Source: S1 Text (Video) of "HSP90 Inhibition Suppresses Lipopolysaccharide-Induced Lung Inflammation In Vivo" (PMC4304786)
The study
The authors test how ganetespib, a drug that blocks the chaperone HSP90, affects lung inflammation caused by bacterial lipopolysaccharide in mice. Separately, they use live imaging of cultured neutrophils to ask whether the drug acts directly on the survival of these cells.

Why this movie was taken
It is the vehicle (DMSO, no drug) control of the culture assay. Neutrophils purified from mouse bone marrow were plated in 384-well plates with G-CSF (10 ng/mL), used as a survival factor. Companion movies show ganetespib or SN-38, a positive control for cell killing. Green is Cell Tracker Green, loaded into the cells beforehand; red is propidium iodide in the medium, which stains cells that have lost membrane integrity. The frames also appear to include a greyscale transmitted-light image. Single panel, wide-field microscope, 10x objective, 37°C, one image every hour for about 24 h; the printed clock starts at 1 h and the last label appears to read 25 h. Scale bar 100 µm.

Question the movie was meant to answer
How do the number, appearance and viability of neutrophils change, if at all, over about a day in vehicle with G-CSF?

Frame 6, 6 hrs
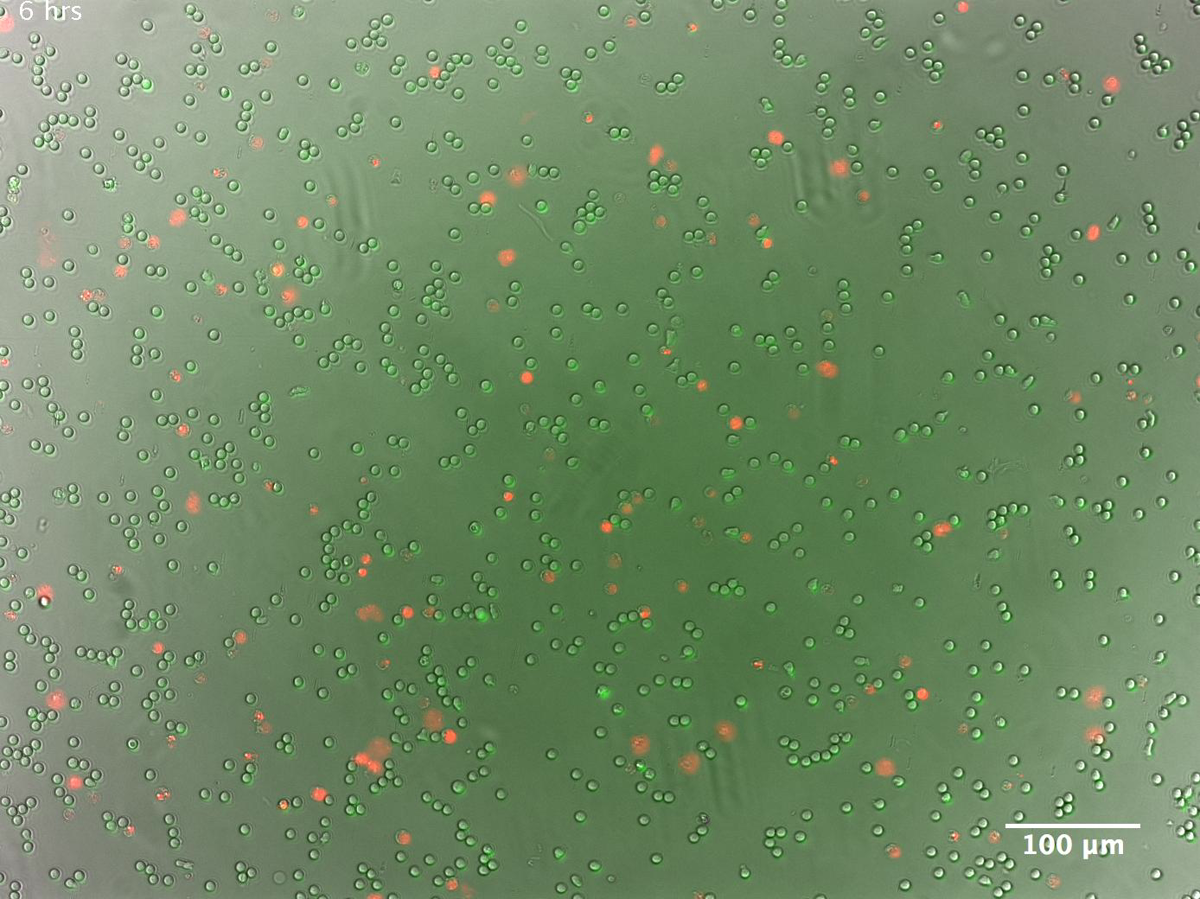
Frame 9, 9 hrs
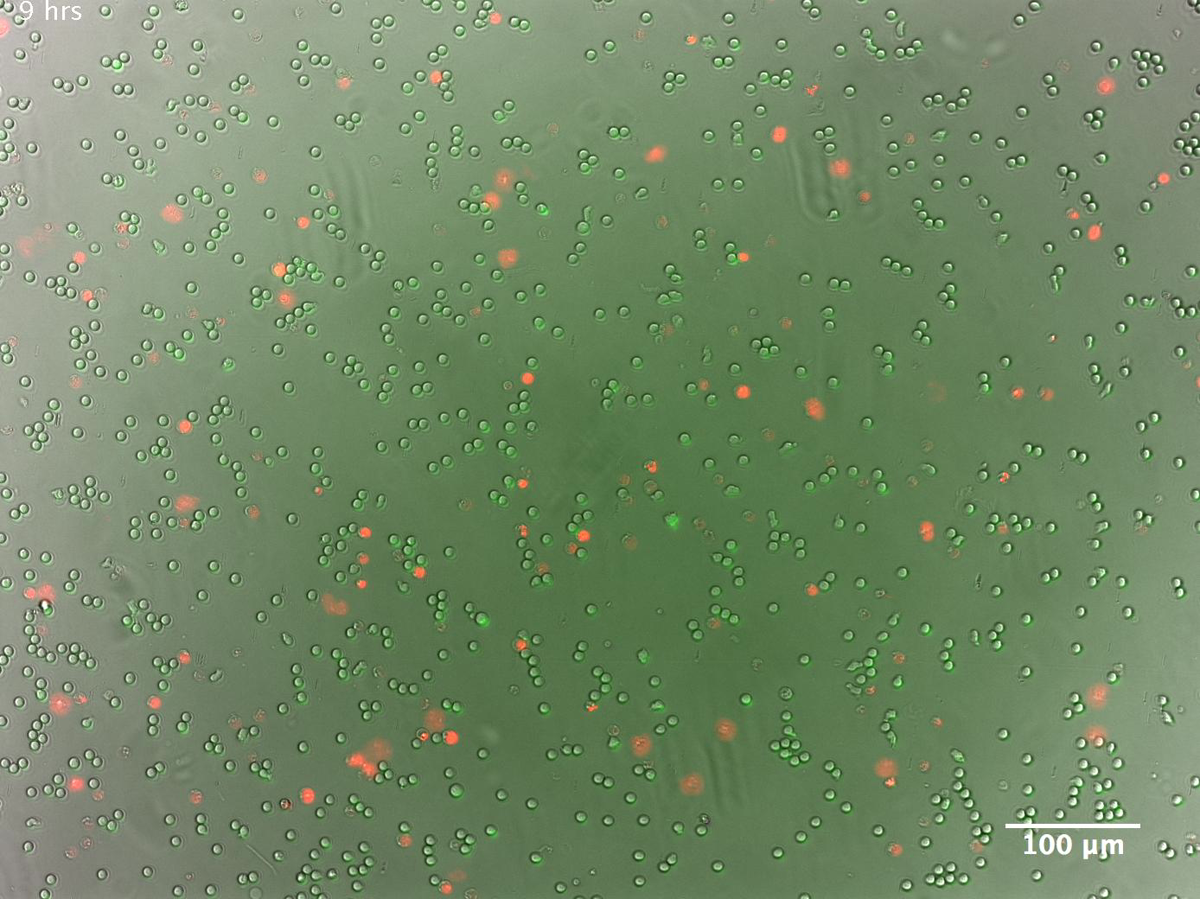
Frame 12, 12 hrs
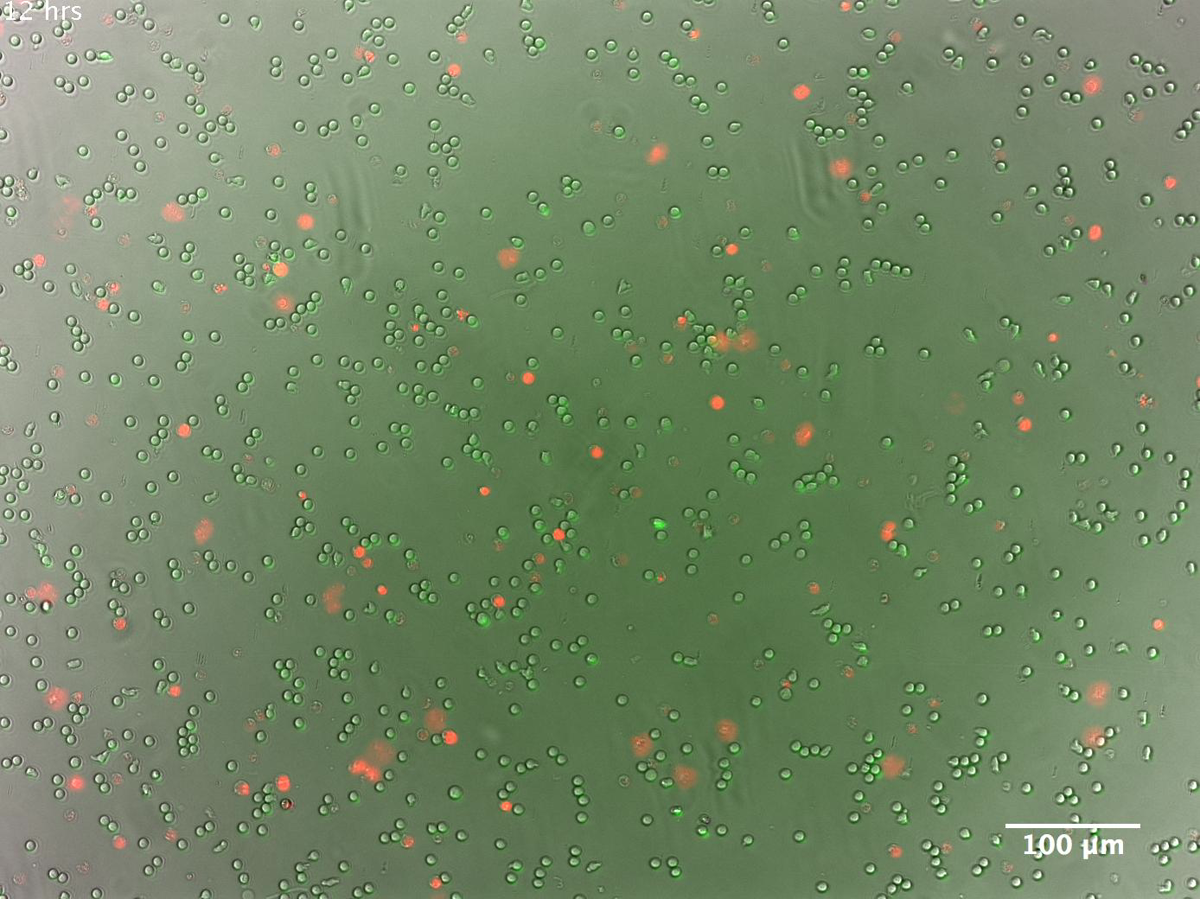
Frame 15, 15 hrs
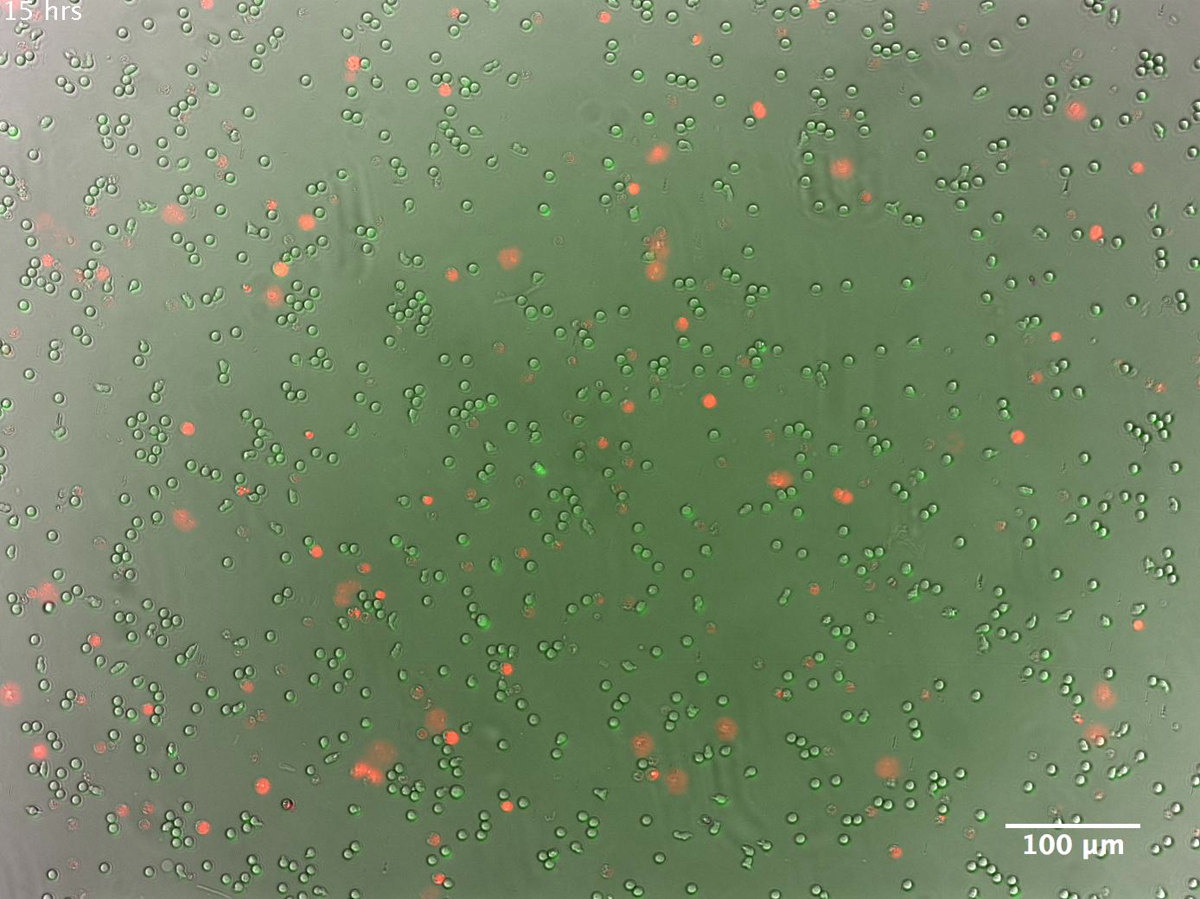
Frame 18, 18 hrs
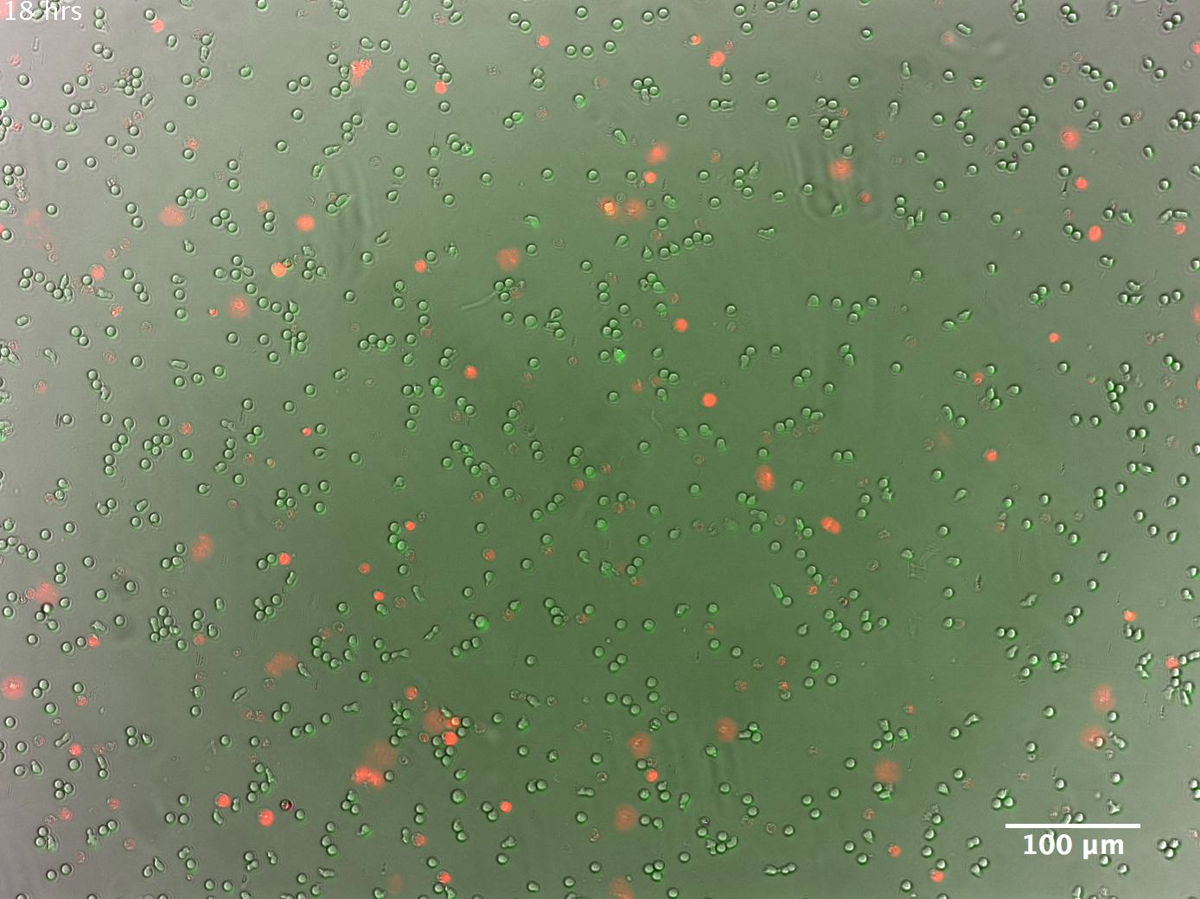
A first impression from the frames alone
Transient swarm-like rosette forms on a corpse pair and dissolves within about two hours. Seen: at 11 h a tight rosette of intact cells surrounds a diffuse pair; at 12 h a similar pair with cells on one side lies roughly 160 µm away; by 13 h it is about 100 µm further on without a crowd. Most other large corpses attract no comparable crowd at that time. Known: neutrophils swarm in tissue toward dying cells through LTB4 relay. Inference: a miniature, self-ending swarm may occur in a nearly pure culture, triggered by a particular corpse rather than by death in general. Cells may instead have stuck by chance to exposed DNA.

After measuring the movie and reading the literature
Crowd around a wandering pair of dead neutrophils
A brief knot of live neutrophils really does sit on one pair of dead cells at 11-12 h, but a knot this marked is expected about once by chance among the dead cells examined, and what was missed is that this one pair, parked until 10 h, then roams hundreds of micrometres as a unit for reasons the movie cannot show.

Neutrophils in tissue can converge on a dying neighbour and build a swarm. The first reader suspected a miniature, self-ending swarm around a pair of propidium-positive corpses. The decisive test, directed approach before contact, cannot be run on hourly frames.

The crowd is there. At 11 h eight intact cells lie within 23 µm of the pair where local density predicts 1.7; at 12 h six, at 13 h one. The 12 h excess is fragile: touching cells give p=0.0125 with one outline and 0.071 with another. Only 1 of 587 corpse-frames in this movie reaches p<=0.005, corpses touch fewer cells than random outlines (365 against 490), and about one such two-frame event is expected by chance. A looser count, within 23 µm, shows a small excess around corpses (2.38 against 2.20 cells), largely from a few corpses in dense areas. None of four other movies has a crowd of eight. A swarm is not excluded, but it is not supported.

The reader missed the pair's history. The 'similar pair' at 12 h is almost certainly the same pair. It was parked from 8 to 10 h, then appeared 60, 165 and 99 µm away in successive hours, and kept moving to 25 h. Its spacing is 18-20 µm in all nine frames from 8 h on where both bodies are separable. Three nearby corpses stayed within 5 µm, but leaving is not rare: only 9 of 22 large corpses present at 8 h kept their spot.

What moves the pair is untested. I lean slightly to live neutrophils sticking to it. Large red objects leave their spots less once intact cells are lost in SN-38 (32 of 113, then 15 of 285), and more in the later hours of G-CSF vehicle and GM-CSF/ganetespib. But the direct evidence does not favour it. A cell touches the pair in 13 of 15 frames, with 11.0 expected by chance (p=0.20); contact does not predict its next step; and it was also touched while parked. Across this movie, departing corpses had fewer contacts than staying ones. G-CSF/ganetespib, rich in live cells, shows no rise. Local passive drift remains nearly as likely. A DNA link is a guess.

The paper plots only percent PI-positive cells. Transient swarms around chromatin-releasing neutrophils are known in zebrafish, and dragging of passive beads by amoeboid cells is known in Dictyostelium. What is left is one unexplained roaming corpse pair. Minute-scale imaging with DNase would settle it.

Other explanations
(1) Miniature swarm recruited by this corpse. For: 8 cells against 1.7 expected locally at 11 h. Against: only 3-6 cells near the pair at 8-10 h, no excess of touching cells on corpses as a class, 0 of 4 other movies with such a crowd, about one such event expected by chance. Approach cannot be tested hourly. About 0.1. 
(2) Passive drift of a loosely attached or floating pair (local convection, handling), with overlap by chance. For: contact is no more frequent than chance and does not predict steps. Against: jitter about 1 px, three neighbours fixed, other mobile PI+ bodies seen in the lists do not share its steps, and most large PI+ objects in SN-38 stay put late. SN-38 corpses may adhere differently. About 0.4 for the movement of the pair. 
(3) Other causes of the movement, or both together: about 0.15. 
(4) Different pairs at each time: below 0.05; site empties as the new one appears, spacing and brightness asymmetry conserved, though hourly jumps of 60-165 µm leave identity inferred. 
(5) Display, splice or focus artefact: below 0.02; transmitted light and red agree. 
Rival 1 concerns the crowd; 2 and 3 concern the movement.

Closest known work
Nearest for the crowd: PMC8298094 (opened, passages): in wounded zebrafish, clusters form around one pioneer neutrophil that releases chromatin; in 14% of larvae clusters form and dissipate within 1 h. Same: short-lived cluster near extracellular DNA. Differs: wound, tracked approach, pioneer PI-negative at onset. 
Nearest for the moving pair: PMC6364505 (opened, passages): Dictyostelium cells bump into 15 µm beads by random motion, sometimes attach and drag them; beads stay still without contact. Same: passive cargo of similar size among amoeboid cells. Differs: beads, another organism, contact and dragging seen directly, which is lacking here. 
PMC9038224 (opened): review; death of few cells can attract neutrophils, transient swarms known in infected mouse tissue. 
PMC10777075 (opened): in vitro swarming of mouse neutrophils on patterned targets; no roaming corpse in the passages read. 
PMC10980821 (opened): NET-releasing cells trigger NETs in neighbours. 
PMC5423591 (opened by keyword): only reference-list hits. 
PMC7372224: seen only in search results. 
Left as new: at most one unexplained roaming pair of neutrophil corpses. Ten searches found no account of neutrophils carrying linked corpses; a limited search.

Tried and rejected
Corpses as general attractors: touching cells at or below chance in S1 (365/490), S2 (390/680), S5 (219/474); S4 56 against 49, only 49 corpse-frames. Some shortfall could come from weaker cell detection over red or space taken up by the corpse. 
Contact as the cause of movement: not supported for the pair, nor for corpses in S1, S2 (0.63 versus 0.56, near equal) or S5 (0.43 versus 0.48); S4 is suggestive (1.32 versus 0.64, 35 and 12 objects) but mostly one or two clumps. 
Field-wide drift: rejected. 
Nearest-neighbour displacement is confounded by merging objects, so a two-frame departure test was used; it can still count fragmentation and fading. 
Detector control: it ranks the visible 11 h knot second of 587 in S1. Detection fails in frame 3 of several movies through focus, and counts some debris. 
Not run: systematic search for other linked pairs.

